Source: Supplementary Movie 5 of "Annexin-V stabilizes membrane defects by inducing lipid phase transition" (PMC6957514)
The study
The authors use high-speed atomic force microscopy (HS-AFM), with fluorescence methods and simulations, to study how annexin-V (A5), a protein that binds negatively charged lipids when calcium is present, assembles on artificial membranes and how this might relate to repair of ruptured cell membranes. There are no cells: the membranes are DOPC/DOPS (50:50) on mica, and the A5 is from human placenta.

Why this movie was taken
To look at A5-covered membranes together with other, A5-free membrane. Membrane patches already covered with A5 2D-lattices (patches A and B in the paper) lie on mica in buffer with calcium (2 mM in the stated recipe). Small DOPC/DOPS vesicles are then added to the fluid cell, mimicking intracellular vesicles; the exact time of addition is not stated. Single panel, no fluorescent marker: the false colour shows surface height, brighter being higher. No height scale is printed, and whether contrast is constant is not stated. Image size 750 x 750 nm, 1 s per frame, clock 0 to 260 s.

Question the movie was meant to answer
After vesicles are supplied, what happens on the mica surface and to the A5-covered patches, where and when?

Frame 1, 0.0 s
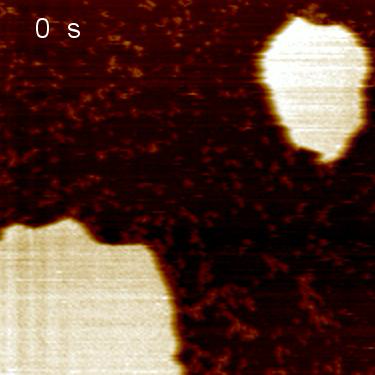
Two islands of DOPC/DOPS bilayer sit on mica, each already coated with annexin-V, and the surface between them is still free of continuous membrane. Calcium bridges A5 to the negatively charged phosphatidylserine headgroups. In other work, bound A5 forms trimers that pack into a 2D crystal, which stiffens the membrane and slows lipid diffusion. The A5 coat is known here from the preparation, since this scan does not resolve the lattice.

The smaller island, roughly 200 by 300 nm, is seen whole, while the larger one extends out of view. Both stand well above the mica as plateaus without visible holes. Their sharp, angular outlines suggest a stiff coat, because a fluid bilayer's line tension would tend to round its edge, though pinning to mica could also hold such a shape. The low, sparse specks between them are probably adsorbed A5 or lipid fragments.

The experiment supplies A5-free vesicles, stand-ins for intracellular membrane. They might burst and spread on the mica, dock on or fuse with the coated islands, or join only at exposed bilayer edges, where A5 could move onto the new lipid. No intact vesicle or spreading bilayer is visible yet, so this frame serves as the baseline.

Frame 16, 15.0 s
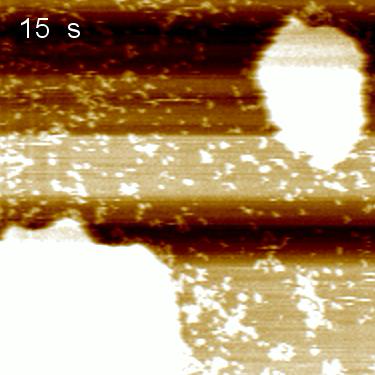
The coated islands hold steady for about 13 s, then the height baseline rises at 14 s and lurches at 15 s, probably because adding vesicles disturbed the fluid cell and cantilever. The raised bands are not new bilayer: they span the scan, lift mica and islands alike, and end along scan lines rather than at a membrane edge. The same kind of specks still lies on the mica inside them.

Both islands keep their main contours and position until then, as expected if the A5 coat and mica contact hold the lipid in place. The small notch at the smaller island's narrow end is still there at 13 s; it looks smoother at 14 and 15 s because the lifted baseline clips it, so no lipid rearrangement need be inferred. Tall specks appear for single scans on the islands' edges, for example at 4, 8 and 13 s, probably loosely held protein or lipid met by the tip.

On the mica, many small specks shift or vanish between scans, whereas the clusters beside the larger island persist with changing outlines. This suggests weakly adsorbed material, possibly A5, that moves or exchanges with solution. No vesicle docking, rupture or spreading can be identified yet.

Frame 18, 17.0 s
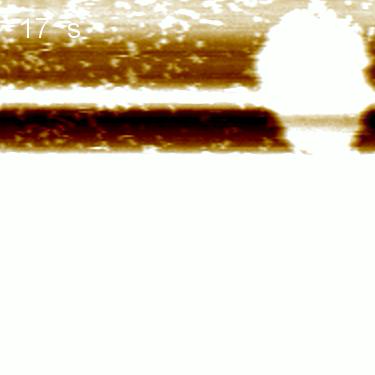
The A5-coated islands show no resolvable response yet. The disturbance that began at 14 s has grown until the height signal saturates over more than half the 17 s scan, hiding the larger island. This is not a bilayer flooding the mica: the blank region begins along a scan line, cutting straight across the smaller island's narrow end and the mica beside it, whereas spreading lipid would advance from rupture sites with its own edge. The tip has probably been thrown off by injection of the vesicle suspension, though drift or loss of feedback would look alike.

Where height can still be read, the mica carries separate specks and no continuous membrane. Both islands keep their outlines at 16 s, and the visible part of the smaller one remains in place at 17 s, consistent with calcium-bound A5 and mica contact anchoring the lipid against the disturbance. Vesicle arrival beneath the saturated area cannot be judged.

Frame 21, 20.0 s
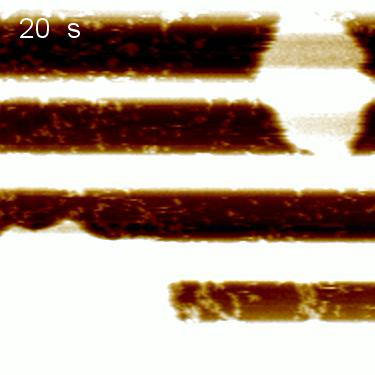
The coated islands come through the disturbance in place, and A5-free membrane has not yet visibly assembled around them. As readable strips of surface return from 18 s, the larger island, hidden at 17 s, reappears with its edge where it was, and the smaller one still tapers to its narrow end. Where the smaller island's top falls within the height range, it is level and unbroken, with no bulge from a docked vesicle and no hole. This fits a calcium-bound A5 coat holding the lipid together, although mica adhesion alone could do the same.

The mica strips still carry separate, shifting specks, with the persistent clusters beside the larger island, rather than a raised sheet with a spreading edge. The blank bands, several per scan, cross mica and islands alike, so they reflect an oscillating tip baseline, probably from the injection. Vesicles may already be in solution, but rupture or spreading within these bands would be missed.

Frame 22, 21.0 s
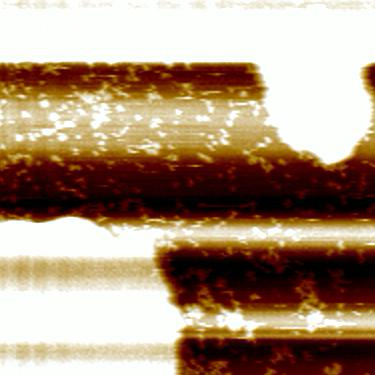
The A5-coated islands stay anchored, and the mica around them still carries no A5-free bilayer. More of the surface is readable than a second ago. The smaller island's lower flanks and narrow end can be followed almost continuously. The larger island's edge lies where it did at 20 s, with the persistent clusters still beside it. Two strips of the larger island's top fall within range and look level and unbroken, so no hole or docked vesicle is resolved there, although its saturated areas remain unknown.

The specks on the mica look brighter and more numerous in the raised bands, but these are probably not newly landed vesicles. The same bands lift the bare mica between them, pushing small features towards saturation, while specks in neighbouring unlifted strips remain faint. A few vesicles among them cannot be excluded. Rupture should leave flat, growing membrane discs, and none is visible, so vesicles have either not arrived in number or not yet burst where the surface is readable.

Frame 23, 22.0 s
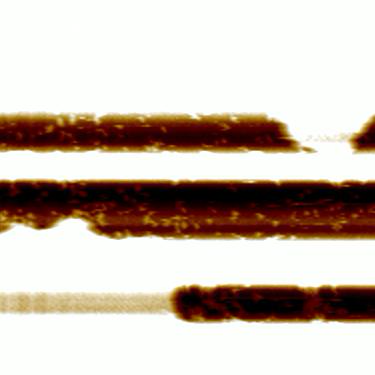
The A5-coated islands remain anchored and show no resolvable gain or loss of membrane, while the tip disturbance again hides more of the surface than at 21 s. The smaller island's converging flanks reappear where expected, although its narrow end is now hidden. The larger island keeps the peak on its upper border and the same side edge. Small differences along these outlines follow the shifting height baseline, so they are not evidence of lipid spreading or A5 growth.

The one strip of the larger island's top within range is level and unbroken, and the sliver readable on the smaller island shows no hole. The exposed mica still carries scattered specks and the clusters beside the larger island, with no flat disc of the kind a ruptured vesicle should leave. Any vesicles present have therefore not yet made a resolvable bilayer in the readable strips. Docking or rupture in the saturated areas remains unknown.

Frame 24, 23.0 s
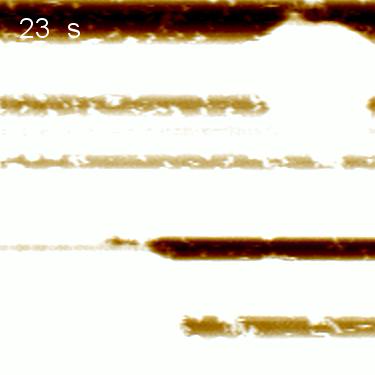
The A5-coated islands hold their positions, and no A5-free bilayer can be identified on the readable mica. Saturated bands now hide still more of the surface. The smaller island's broad end is back in view, and its sides still converge on the narrow end. Short stretches of the larger island's side edge also lie where expected, so neither coated membrane has visibly detached or spread.

The mica strips remain broken up by separate specks, and the clusters beside the larger island recur in nearly the same places, as firmly adsorbed lipid or protein would. Their ragged look here comes mainly from the raised baseline clipping small features, so it does not show vesicles landing. Only a thin, nearly saturated sliver of the larger island's top can be read, too little to test for docking or holes. Vesicles could be arriving unseen, but no flat, growing disc marks a rupture yet.

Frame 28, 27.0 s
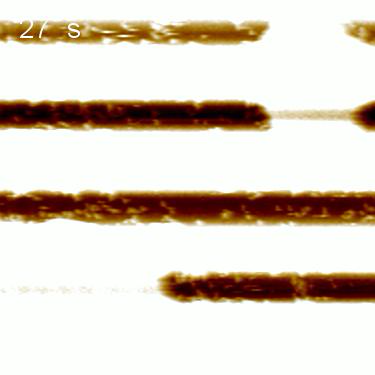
The coated islands come through a second, sharper disturbance still anchored, and the mica around them has gained no visible A5-free bilayer. At 24 and 25 s the signal is lost abruptly along a scan line, probably from renewed injection or mixing, so vesicle landings then would be missed.

At 26 s the smaller island's slanting flank returns where it was, but the larger island's outline appears more than 100 nm too far out. This is not spreading membrane: the baseline there is nearly saturated and features are smeared along the scan, and by 27 s the side edge is read at its earlier place. By then a thin strip across the smaller island's top is level, with no hole or docked vesicle resolved there. A calcium-bound A5 coat plus mica adhesion would explain this stability.

The mica looks crowded with streaked specks at 26 s, as loosely held A5, lipid fragments or small vesicles dragged by the tip might. Because the baseline was unstable and the 27 s strips show mostly small, separate specks again, this is not good evidence of mass vesicle arrival. No flat, growing disc reports rupture.

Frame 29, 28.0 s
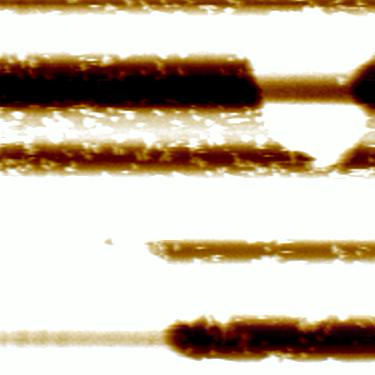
The A5-coated islands remain anchored, and A5-free bilayer has still not formed in any readable area. More of the smaller island can be followed than at 27 s: its flanks converge to the same narrow end, and a broader strip across its top is level, with no resolved hole or docked vesicle. The larger island's side edge also holds, and a thin strip of its top is unbroken, so the coat and underlying lipid show no sign of peeling or rupture there.

The pale, speckled band beside the smaller island could be mistaken for spreading membrane. It follows the scan lines, reappears on the island's far side, and lies between strips of low mica, so it is probably lifted baseline. Its bright specks may be the usual adsorbed material pushed into saturation; a few vesicles could be among them, but no flat, growing disc shows that any has burst.

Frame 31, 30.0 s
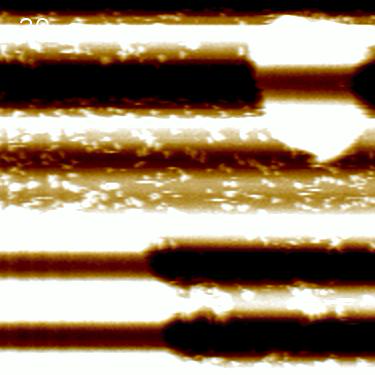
The A5-coated islands stay anchored, and the newly readable surface still shows no A5-free bilayer. The 29 s scan recovers the smaller island's broad end, with its angular peak and opposite flanks where they were before the disturbance. By 30 s the whole taper to the narrow end can be followed again, so the coated membrane has lost no resolvable area.

Two strips across the larger island's top are level and unbroken at 30 s, as is one across the smaller island, so no hole or docked vesicle is resolved on them. This is consistent with the A5 coat and mica adhesion holding the lipid in place.

A wide stretch of mica beyond the narrow end is readable at 30 s and carries many separate, partly streaked specks, probably loosely held A5 or lipid pushed by the tip. Some could be vesicles, but the lifted baseline exaggerates them, and none has opened into a flat, spreading disc.

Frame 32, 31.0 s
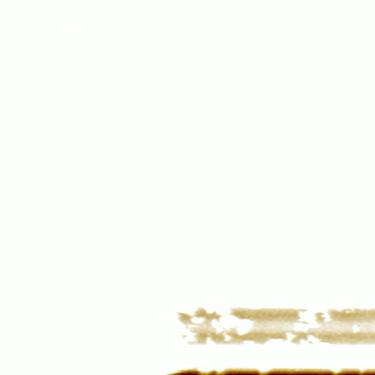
The A5-coated islands cannot be followed for most of this second, because a third loss of the height baseline saturates nearly the whole scan, smaller island included. The uniform blank is not bilayer covering the mica: it hides islands and mica together within one scan, and spreading lipid would leave a step and an advancing edge.

The one useful strip lies on the mica beside the larger island. It ends on the island side about where that edge stood at 30 s, so the coated membrane has probably not spread or retracted there, although clipping blurs the exact boundary. The clusters on this mica recur near their earlier places, with smooth, level gaps between them, as firmly adsorbed lipid or protein would. Those gaps hold no resolved new bilayer disc.

Vesicles could be landing or bursting elsewhere unseen, so this scan neither supports nor rules out their arrival.

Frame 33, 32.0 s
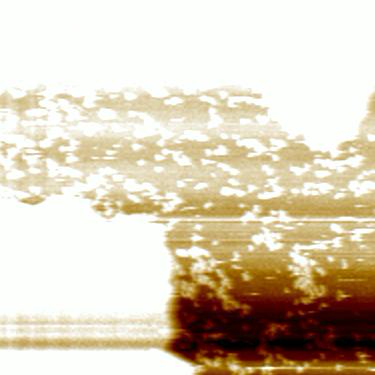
The A5-coated islands come out of the third disturbance still anchored, and the mica between them carries separate particles rather than new A5-free bilayer. The smaller island's flanks again converge on its narrow end, and the larger island's peak and side edge are back, so neither has resolvably spread or peeled. A strip across the larger island's top is level, with no hole or docked vesicle, as expected if the A5 coat and mica adhesion still hold the lipid.

Much more mica is readable than at 31 s. Where its baseline is low, beside the larger island, the persistent clusters resolve into irregular chains of small grains with low surface between them, more like adsorbed protein or lipid aggregates than flat, spreading discs from burst vesicles. Specks look denser on the mica between the two islands, but the lifted baseline there saturates even small ones. Some could be newly arrived vesicles, though none can be identified as such.

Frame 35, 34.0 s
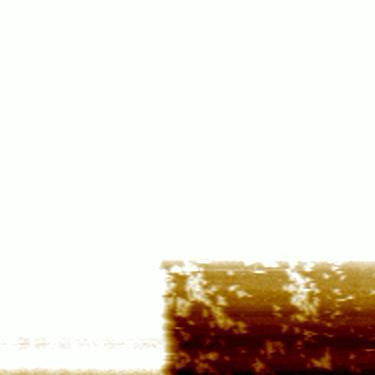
The A5-coated islands still hold their ground, and the clearest view yet of the mica between them shows no A5-free bilayer. At 33 s the baseline there drops, and the crowded particles of 32 s resolve into small, separate specks and short chains on low mica. This weakens the case for mass vesicle arrival: most of that crowding was clipping, though a few small vesicles could still be among the specks. The smaller island's flanks stand sharply above this mica and meet at the same narrow end, with no fringe of new membrane.

By 34 s the signal saturates again and hides the smaller island. The larger island keeps a steep side edge, and the grain clusters beside it recur in nearly the same pattern, displaced together slightly, as drift would do. Its apparently straighter lower border is therefore not evidence of growth. No flat disc fills the gaps between clusters. Too little of either island's top is readable to test for docking.

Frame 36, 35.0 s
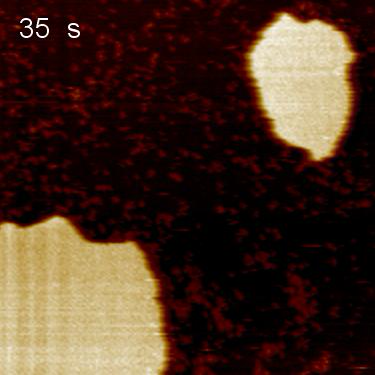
The A5-coated islands have come through the disturbances whole, and by 35 s no A5-free bilayer has formed around them. The height baseline has recovered, so both coated surfaces can be read at once: each is level and unbroken, with no hole, docked vesicle or bulge resolved. This fills in areas that saturation hid earlier and shows that no vesicle landing left a lasting mark there. Faint parallel stripes on the larger island near the scan's edge are probably scanner ringing, not lattice rows.

The larger island's side is curved again, confirming that its straighter border at 34 s came from clipping. The mica carries only low, separate specks, and the clusters beside that island remain in the same pattern, as firmly adsorbed protein or lipid would. A thin, low rim along its side is too slight to call new membrane. Vesicles may be in solution, but any rupture so far has left no lasting bilayer disc here.

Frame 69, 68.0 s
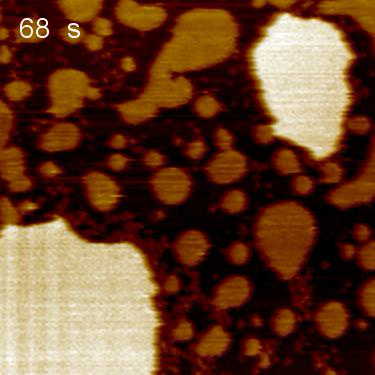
The supplied vesicles are now rupturing on the mica and building new, separate membrane there, which previous scans could not show. The mica is still bare at 41 s, and the first flat disc, about 30 nm across, appears at 42 s. By 46 s there are several of roughly 25-50 nm, about what vesicles half that wide would leave on opening. Coverage then climbs steeply, from about 14% of the mica at 57 s to 40% at 68 s.

The new membrane is probably A5-free bilayer: it stands well below the coated islands, as lipid without a protein layer should, though sparse A5 on it would not be resolved. It also behaves as a fluid. One pair of discs is separate at 46 s, touches by 57 s and belongs to a long merged patch by 68 s, while an elongated patch at 62 s rounds up, as line tension predicts.

No discs form on the coated tops. Tall specks on the islands' edges between 36 and 52 s resemble those seen before any disturbance, so they are more likely loosely held material than docked vesicles. From 64 s a disc lies against the smaller island's flank near its narrow end, first lipid contact with a coated membrane; the coated edge has a small spur there, possibly A5 or lipid rearranging at the contact.

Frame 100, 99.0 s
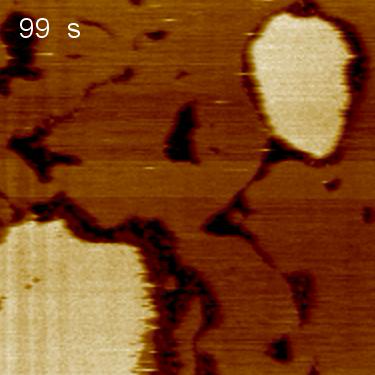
The new bilayer joins into an almost continuous sheet but still stops short of most of the annexin-coated edges. From 68 to 78 s, further lipid supply and merging of neighbouring discs raise coverage of the mica from about 40 to 70%. Filling then slows, reaching about 89% by 99 s: one angular hole roughly halves in width as one rim advances and the opposite stays put, probably pinned on adsorbed material.

A dark moat persists around most of both islands, broadest where grain clusters flank the larger one. A5 at the edges or on the mica may impede spreading and fusion. The moat is not complete, however. From about 78 s the sheet abuts the smaller island's flank near its narrow end, where the disc had landed, without a resolvable gap, and at 98 to 99 s a neck of sheet begins to cross the moat at the larger island's upper edge. Neither contact has yet cost resolvable coat, though the tall coated flank could hide a gap of a few nanometres.

The larger island's side turns ragged and recedes slightly at 99 s, as an A5 lattice edge exchanging molecules would, though tip drag could also fray it. Tiny pits visible inland by 90 s stay put between scans, so they are more likely missing units in the lattice than loosening of the coat. No clear A5 spreading onto the new sheet is visible.

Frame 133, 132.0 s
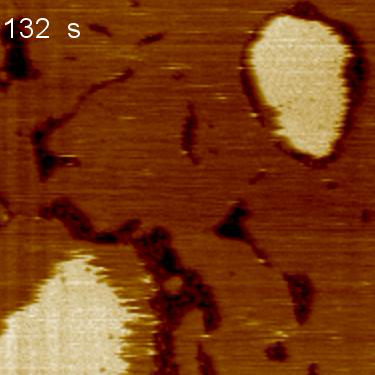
The larger island is losing its annexin-V lattice while its lipid stays behind. Loss starts at about 102 to 104 s at the corner where the sheet abuts the island and a neck has just crossed the moat. The lattice front has moved inward there by about 180 nm by 132 s, and roughly two fifths of the visible lattice is gone. The vacated area sits at the height of the A5-free bilayer, and the moat still marks the former edge, so the membrane has not peeled away.

Joining the membranes probably lets A5 at the lattice edge diffuse onto the uncovered, PS-containing lipid, so the crystal dissolves from its rim. That A5 would be too mobile to resolve, although the ragged, streaked front suggests molecules leaving and rebinding within a scan.

The smaller island keeps its area until about 130 s. The interior of its coat now shows a faint hexagonal repeat with rows about 15 nm apart, close to the known A5 crystal (unit cell 17.7 nm, PMC9778525), so it is still ordered there. Its one clear contact with the sheet, near the narrow end, has widened since 104 s, streaks gather across it at 122 to 126 s, and the first notch opens beside it by 132 s. Loss starting at contacts on both islands argues against general calcium loss or tip scraping, but the delay shows that touching is not enough by itself, and A5 could also transfer to vesicles in solution.

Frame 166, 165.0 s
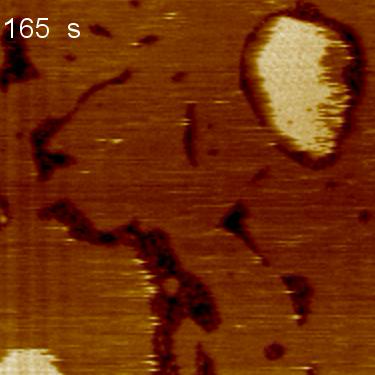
The annexin-V lattice on the larger island has almost gone from view, while the membrane beneath remains. Its front withdraws another 190 nm or so, mostly before 148 s with a brief stall near 143 s, then more slowly. The vacated lipid stays level with the A5-free sheet. A5 is probably leaving the lattice rim as mobile molecules, diluted across the connected membrane. Short-lived streaks on the vacated area, along the moat and at some hole edges may be A5 pausing or rebinding, though tip drag at free edges would look similar.

The smaller island loses about a quarter of its lattice too. A bite opens by 133 s exactly where its moat is interrupted and the sheet meets its lipid at one level, which supports escape of A5 through that contact. The bite fills again within a few seconds, reopens, and is largely refilled at 165 s, so A5 there probably both leaves and rejoins. The opposite flank, still behind an open moat, frays from about 141 s and has a deep bite by 165 s; A5 lost there may move through the island's own lipid toward the opening, or into solution. The remaining core stays crystalline, with hexagonally arranged rows about 15 nm apart, so the loss is at the rim rather than a general thinning.

Moats and most holes barely change, although the triangular hole shrinks by about a quarter.

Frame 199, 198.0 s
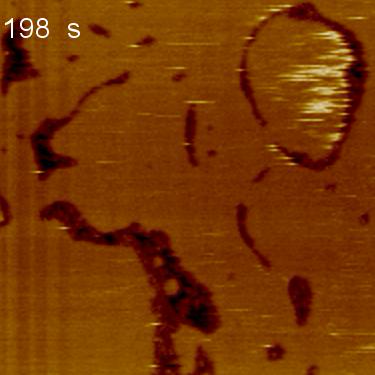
The smaller island's annexin-V lattice collapses toward the side away from its lipid bridge. As lattice clears, the bridge on the flank near the narrow end is fully exposed by 170 s: about 60 nm of membrane level with the sheet on both sides. It is the contact that was already there while the coat was intact, not a new junction. Lattice loss spreads from beside it, clears much of the narrow end by 182 s and then accelerates, from about 25,000 square nanometres at 174 s to about 5,000 at 190 s. The lipid stays at the A5-free sheet's height. A5 probably drains across this opening and dilutes below the density that sustains its crystal; transfer to vesicles could still contribute.

A5 also rearranges within the island. The remaining core keeps its hexagonal rows until about 180 s, partly re-expands at 186 s as streaks return to the cleared narrow end, and shifts by 192 s. By 198 s only streaky material remains against the unbridged side, as expected if mobile A5 persists longest far from the exit, though tip drag may shape the streaks.

The larger island's last lattice withdraws from view by 179 s. The moat on the smaller island's bridged side keeps its width although the coat beside it has gone, so coated edges alone did not hold the lipid back. One triangular hole closes to a slit, so some filling continues.

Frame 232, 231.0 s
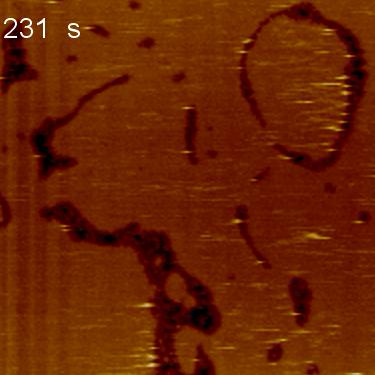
The last annexin-V assembly on the smaller island wanders, breaks up and dissolves, leaving lipid level with the surrounding sheet. A compact patch gathers in the island's interior at 204 s, lies against the unbridged side at 209 s, spreads along it by 214 s and reappears inland at 220 s. It has fragmented by 226 s, and only short streaks line that edge at 231 s. Shifts of tens of nanometres within about 5 s fit a small, weakly held cluster that repeatedly loses and regains A5, and argue against edge fraying by the tip alone. Once the A5 density falls too low, the cluster probably cannot re-form. The still-open bridge remains the likely exit.

Streaks become commoner on the open sheet, probably dispersed A5 briefly clustering, although tip noise could contribute.

Lipid supply has not stopped: inside the larger island's moat, a small disc roughly doubles in length and a second patch appears beside it by 214 s. The smaller island's moat barely changes.

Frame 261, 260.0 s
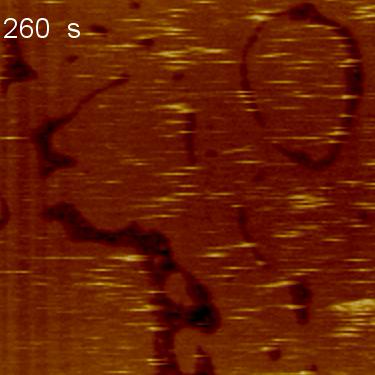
The annexin-V lattices do not re-form, so the formerly coated islands and the vesicle-derived sheet end as one connected membrane with no stable A5 crystal. The bridge across the smaller island's moat stays open, and lipid on either side lies level. The moats and most holes barely change, so filling has nearly stopped.

A5 has probably become a dilute, mobile population whose molecules meet, cluster briefly and separate. Short streaks keep returning along the smaller island's unbridged edge, gather into a small patch at 246 s and larger ones from 255 to 258 s, and are sparse there by 260 s. Streaks also cover about 2 to 4% of the open sheet until 255 s, then 5 to 8% from 256 s, including multi-line patches tens of nanometres across on membrane that was never coated. This supports redistribution of A5 onto the new lipid, but supply from solution could contribute. The late jump coincides with blurring of moats and holes from about 256 s, so part of it may be poorer tip tracking; for the same reason, the fading of narrow slits then does not show lipid filling.

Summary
Calcium holds annexin-V (A5) on PS-rich bilayer, where it packs into a 2D lattice that probably lasts only while A5 stays dense. At first, two lattice-coated islands stand on otherwise bare mica and keep their outlines through strong height disturbances at 14–34 s, probably from vesicle injection. Vesicle-derived bilayer discs appear from 42 s, merge like fluid membrane and cover about 70% of the mica by 78 s and 89% by 99 s, leaving a moat around most of both islands.

The sheet touches the smaller island's flank from about 78 s and crosses the larger island's moat at 98–102 s. The larger island loses lattice from that edge from about 102–104 s, and its last lattice leaves view by 179 s. The smaller island erodes from 132 s at its contact, then collapses mainly between 174 and 190 s; its core keeps hexagonal rows about 15 nm apart until about 180 s. Its last cluster wanders and breaks up by 226–231 s. The vacated membrane stays, level with the new sheet. Short-lived streaks, probably mobile A5, then spread across both until 260 s.

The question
The movie answers this partly. It clearly shows where and when: discs form on mica, not on coated tops (42–68 s), then join into a sheet that stops short of most coated edges (78–99 s). The lattices later disassemble inward from their edges, the larger at about 102–179 s and the smaller at 132–231 s, while their lipid remains (99 and 260 s frames compared). The cause is less certain. Loss beginning at contacts suggests that A5 diffuses onto A5-free membrane and becomes too dilute to stay crystalline. Unlabelled height cannot follow A5 once it leaves the lattice, exclude transfer to vesicles in solution, or show vesicle arrival during saturated scans (22 and 31 s).

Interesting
First, new bilayer halts at a moat that mostly persists after the lattice is gone, and mica coverage levels off near 93%. In the paper's Supplementary Movie 2, bilayer forming without A5 lattices closes completely in about 186 s. Something linked to A5 therefore probably impedes lipid; because the moat outlasts the coat, A5 adsorbed on the mica is a better candidate than the coated edge alone. Lipid supply may also differ. Uncoated islands, and mica rinsed of free A5, would separate these.

Second, contact comes before lattice loss, but with a delay: about 50 s on the smaller island. Supplementary Movie 1 shows a lattice sharing one small patch with bare lipid for 48 s, its border ragged but its area not declining. Bare lipid alone is thus not enough; probably the amount of connected membrane, and how wide the contact is, decide. I am fairly confident of the association, less of the cause, because the tall flank could hide a narrow gap at first. Labelled A5 could be tracked across bridges opened deliberately, with vesicle-free and PS-free controls.

Third, a last compact cluster moves tens of nanometres between scans at 204–220 s before fragmenting, and brief patches appear on new membrane at 255–260 s. A5 may be near a critical density for assembly. This is tentative, because tip drag and poorer tracking after about 256 s could contribute. Varying imaging force and available membrane area, then adding A5 to seek regrowth, would test it.

